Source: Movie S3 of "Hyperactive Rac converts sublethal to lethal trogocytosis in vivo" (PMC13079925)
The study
The authors use the Drosophila ovary to ask how the small GTPase Rac affects the way a few somatic cells, the border cells, interact with the much larger germline cells. An egg chamber holds 15 nurse cells and one oocyte, surrounded by somatic follicle cells; border cells are a small group of 4 to 8 cells that arises from the anterior follicle cells.

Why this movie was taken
It is the control for films of egg chambers whose border cells express active Rac (Rac G12V). Here slboGal4 drives the neutral protein LacZ (label "LacZ"). Green is slbo4XPH-EGFP, border cell membranes; cyan is UMAT-Lyn-TdTomato, nurse cell membranes; magenta is Ubi-Histone-RFP, chromatin in nuclei. Single panel, live imaging with spectral unmixing; brightness cannot be compared between movies. Each frame is a maximum z projection, 6 min apart, clock 0 to 126 min. Scale bar 10 µm by the movie caption (the related figure legend says 20 µm).

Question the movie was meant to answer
In a control egg chamber, what do the border cells, the nurse cell membranes and the nurse cell nuclei do over about two hours?

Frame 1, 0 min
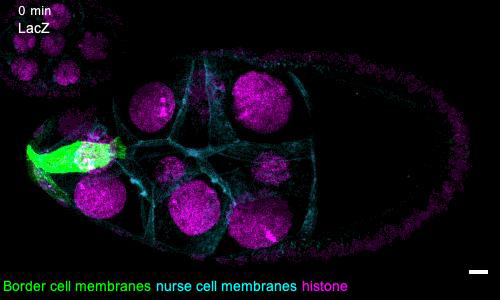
The border cells are at the start of their migration through the germline. In a Drosophila egg chamber of about stage 9, 4 to 8 border cells normally leave the anterior follicular epithelium, carrying two polar cells, and squeeze between the nurse cells toward the oocyte. From other work, oocyte-derived ligands activate receptor tyrosine kinases on the border cells, Rac helps guide the cluster, and E-cadherin on both border cells and nurse cells is needed for the passage (PMC5382290). The nurse cells are giant, polyploid sisters of the oocyte that supply it with cytoplasm, so the migrating cells are tiny beside them. This LacZ control sets the baseline for asking what excess Rac activity in border cells does to that germline.

Here the bulk of the cluster lies inside the chamber, yet slbo-driven membrane label still stretches back to the anterior tip, so the group probably has not fully detached. The strong histone signal within its outline is a single disc about 20 µm wide, the size of a nurse cell nucleus, so it is probably a nurse cell nucleus overlapping the border cells in projection; their own small nuclei are not distinct. A short, ruffled protrusion points oocyte-ward, close to where nurse cell membranes meet ahead of it. Those membranes form thin, largely continuous boundaries, with a few brighter patches along them, and the large nurse cell nuclei look rounded and intact. Follicle cells already line the oocyte, whose interior lacks nurse cell membrane signal.

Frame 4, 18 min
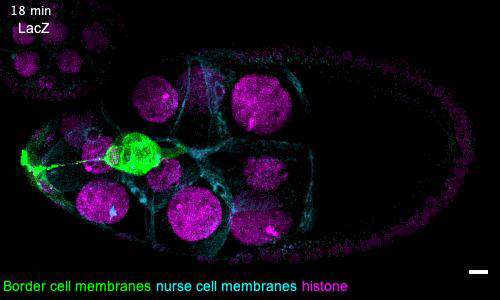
The border cell cluster is pulling free of the anterior epithelium and moving between the nurse cells toward the oocyte. Its broad rear attachment narrows to a neck by 6 min and then to a thin thread still joining it to the anterior tip, so detachment is nearly but not fully complete. The front of the body advances about 25 µm by the caption's scale, near 1.4 µm/min, and its pace does not clearly change as the neck thins, so the attachment seems to hold it back little. The rear gains more as the stretched tail draws in and the body rounds up. Probably actin protrusion pulls in front while myosin contracts the rear, though neither is labelled.

At the front, the protrusion briefly forks, shortens, then becomes a single process reaching toward the nurse cell junction ahead, which suggests probing before commitment to the central path.

A spot of nurse cell membrane marker appears inside the cluster's front at 12 min and travels with it to 18 min, as expected if a border cell has taken up a piece of nurse cell membrane; similar spots fill the border cells in other control films of this study. Overlap in projection is less likely, because a fixed membrane would be left behind.

The nurse cells otherwise accommodate this passage, with boundaries largely continuous. Their nuclei stay mostly rounded, but the one touching the cluster's front flank shows a shallow dent along the cluster's edge at 18 min, possibly from pressure, possibly from projection. The small membrane-labelled rings, including one near the cluster, are probably ring canals linking nurse cells, which may explain some earlier bright patches.

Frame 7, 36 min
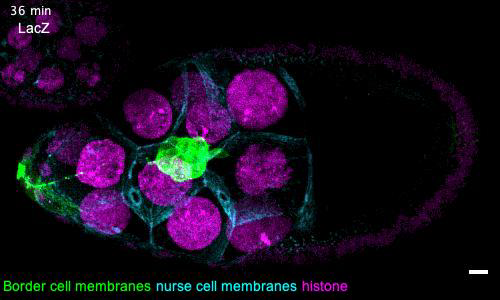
The border cell cluster breaks free and becomes an independent migrating group. Its rear thread still spans the gap faintly at 24 min, but by 30 min it ends short of the cluster and by 36 min only a fragmented remnant reaches back from the anterior tip, so the tether has probably snapped or thinned below detection. The cluster travels a further 25 µm or so (caption scale), about 1.4 µm/min, the same average pace as before and with no obvious jump on release, so the thin thread was probably bearing little load by then.

The leading process shortens as the body draws up to the nurse cell junction, then a new slender protrusion extends beyond it toward the oocyte. This suggests cycles of extension, grip and body advance.

The nurse cells part around the cluster, and membrane boundaries are visible again in its wake, suggesting that the passage closes behind it. The nucleus dented at 18 min has a round outline again under the cluster, so any indentation was brief or came from projection. Apparent size changes and overlap of nuclei with the cluster probably reflect depth shifts in projection.

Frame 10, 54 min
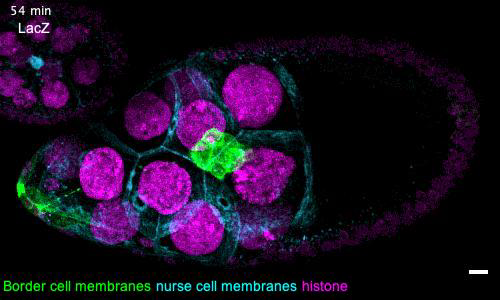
The border cells continue as one compact, detached group, now moving more slowly: about 18 µm in 18 min (caption scale), nearer 1 µm/min than the earlier 1.4. They have crossed the nurse cell junction they were probing. The slender front process shortens to a faint stub by 48 min and is no longer distinct at 54 min as the body moves up, which fits the extend, grip and advance cycle. Part of the slowing may reflect the wait for a new lead protrusion, or squeezing through a tight junction.

A bright spot of nurse cell membrane marker again lies inside the cluster near its front at 48 min and keeps that place at 54 min as the group advances, which strengthens the reading that border cells carry bits of nurse cell membrane with them.

The nurse cells seal the path behind: a thin, straight boundary now runs right up to the cluster's rear, where the group itself had been, and the nucleus it passed is round and unobstructed. A depth shift also brings more nuclei into view, but single-plane films of another control chamber in this study show the same boundary directly behind the cluster, so the passage probably does close.

The nucleus ahead is a small exception to "rounded": its outline looks angular beside the arriving cluster. Its edge was already uneven, so pressure from the cluster is only a guess, and their overlap may reflect projection.

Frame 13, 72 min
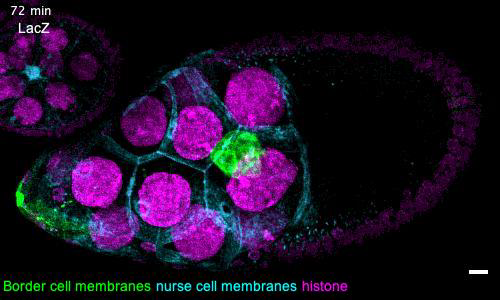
The border cells keep moving as one compact group but slow again, covering about 11 µm in 18 min (caption scale), roughly 0.6 µm/min. The cluster shows no clear lead protrusion toward the oocyte. A short point on its side at 60 min is gone by 72 min, perhaps a brief probe between neighbouring nurse cells. Slower travel without a distinct front process fits protrusion-driven traction, though a fine process could be hidden over the nucleus ahead, and a tight passage could also slow them.

The nurse cells complete the seal behind: their boundaries now meet in a sharp three-way junction at the former site of the cluster, and a short boundary runs from it to the cluster's rear. A membrane line crosses the cluster's projection, so the group is probably following a nurse cell interface.

The nucleus behind emerges round and intact. The one ahead stays angular, but its clearest corner faces the oocyte, away from the border cells, which weakens the idea that they deform it.

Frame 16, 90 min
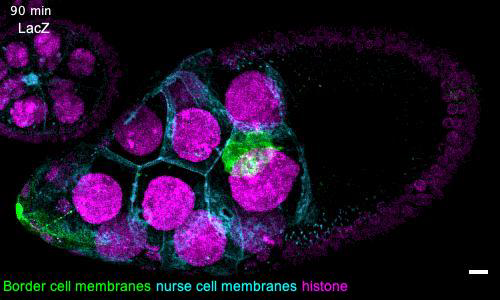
The border cells are nearing the oocyte, but their slowdown continues: the cluster's rear moves only about 5 to 6 µm in 18 min (caption scale), roughly 0.3 µm/min. Its front gains slightly more, about 7 to 8 µm, so the group changes from compact and rounded to broad, tapering oocyte-ward along the nurse cell interface. Its front is now about 9 to 10 µm short of the oocyte boundary in projection. A forward lobe is already visible at 78 min and persists, which suggests that traction has resumed at the front while the body lags. Confinement between the two flanking nurse cells could also flatten the cluster.

The nurse cells keep the passage closed: the boundary from the three-way junction lengthens as the rear moves away. Their nuclei stay intact, but "round" needs qualifying, since two show small notches beside membrane, one in a nucleus far from the cluster. Membrane or ring canals may locally indent nuclei, so such notches do not by themselves indicate border cell pressure.

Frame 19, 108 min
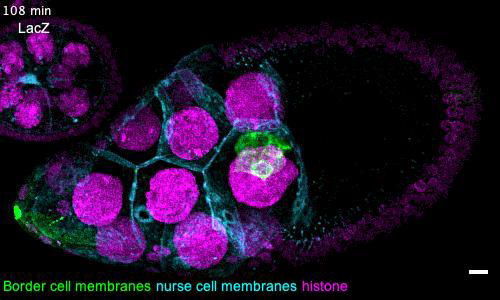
The border cells close in on the oocyte by moving as one body, in steps. Front and rear together gain about 3 µm by 96 min (caption scale), barely shift until 102 min, then gain another 4 to 5 µm by 108 min, which brings the leading lobe to within about 2 to 4 µm of the oocyte boundary. The group keeps nearly the same length through this, so the movement looks like pauses and advances of the whole cluster rather than the rear letting go behind a fixed front. Cycles of adhesion and release, probably with actomyosin contraction, could produce it, although cells rotating in depth could look similar. No long protrusion forms, as expected with so little path left.

The nurse cell boundary that the cluster's rear had been touching is now straight, continuous and clear of it, so the germline closes without a lasting gap.

Beside the central nurse cell nucleus, a membrane ring is progressively uncovered as the nucleus shifts relative to it, supporting the ring canal reading. Nurse cell nuclei stay intact; the one under the cluster keeps its oocyte-facing corner despite greater overlap, so there is still no clear sign of lasting border cell deformation.

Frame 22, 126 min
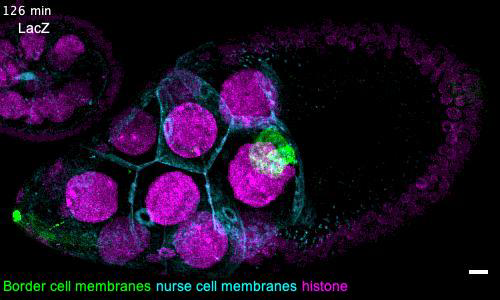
The border cells reach the nurse cell-oocyte boundary, completing their posterior journey. A blunt, bright lobe touches the boundary in projection by 120 min and stays there at 126 min. The rear advances about 7 µm (caption scale) in uneven steps while the front gains about 3, so the group shortens and gathers against the oocyte, as if the front holds while the trailing cells catch up. Contact in projection does not prove adhesion. In other work, border cells that reach the oocyte then turn dorsally toward its nucleus, guided by EGFR signalling (PMC13128136), and later help form the micropyle.

The nurse cells remain separate behind them, with continuous boundaries and no lasting gap. Their nuclei stay intact. The central nucleus loses its small notch, so that shape change is reversible or reflects rotation, while the ring beside it opens to a clear lumen, as expected of a ring canal. The nucleus under the cluster now has a less distinct corner even with border cells close by, further weakening the idea that they deform it. In this control, passage leaves the nurse cells whole; the small pieces of membrane that border cells seem to take up cause no visible harm by the end.

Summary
Border cells cross the germline by protruding and gripping nurse cell membranes. From other work, oocyte-derived ligands and Rac guide this, and E-cadherin on both cell types is required (PMC5382290). At 0 min the cluster lies inside the chamber, still joined to the anterior tip. Its attachment is a thin thread by 18 min, and by 36 min it is detached, with a slender process pointing toward the oocyte. It passes a nurse cell junction by 54 min, travelling as one group. Speed falls from about 1.4 µm/min (0 to 36 min) to 1 by 54 min, 0.6 by 72 min and 0.3 by 90 min (caption scale). The group then closes the last 10 µm in steps, and a lobe touches the oocyte boundary in projection from 120 min. The total path is roughly 95 µm. Nurse cells part locally and reseal: by 72 min their boundaries meet in a sharp junction where the cluster had been. Spots of nurse cell membrane marker ride inside the cluster (12 to 24 and 48 to 66 min), probably membrane taken up by border cells. Nurse cell nuclei shift but remain whole.

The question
In this control, border cells detach, migrate as one group and reach the oocyte boundary within about two hours (0, 36, 72 and 126 min). Nurse cell membranes stay largely continuous and close behind them (72, 90 and 126 min), although small pieces seem to end up inside border cells. Nurse cell nuclei remain separate and intact, mostly rounded; one is dented beside the cluster at 18 min and round again by 24 min, and the angular nucleus beside the cluster at 72 min becomes less so by 126 min. The movie answers the overall course clearly. It answers only partly whether border cells indent nuclei, how much membrane they take, or whether they leave tiny breaks, because projection merges depths. It is one chamber, and it cannot show by itself what active Rac changes.

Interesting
1. The cluster slows well before arrival, as border cells do on average in other work (PMC13128136). It may lose front traction, meet tighter passages or switch to a rotating mode, in which clusters gain little ground (PMC5382290). Slowing is fairly certain, its cause is not. Test: track border cell nuclei in 3D with an F-actin reporter.

2. Spots of nurse cell membrane marker travel inside the cluster's front. Border cells may nibble nurse cell membrane as they grip it, and other control films of this study show many such spots. That spots move with the cluster is fairly certain; uptake is probable, since projection cannot place them inside a cell. Test: single-plane imaging with a lysosome marker, while lowering Rac or engulfment receptors in border cells only.

3. slbo-driven membrane label remains at the anterior tip through 126 min, with a short beaded thread, though it shrinks to roughly a quarter of its area at 6 min. It could be a torn tether, or, for the sheet that encloses small flattened nuclei, slbo-expressing follicle cells that never left. Persistence is certain, identity is not, and a depth shift could explain part of the shrinkage. Test: photoconvert cluster membrane before detachment, or label single cells.

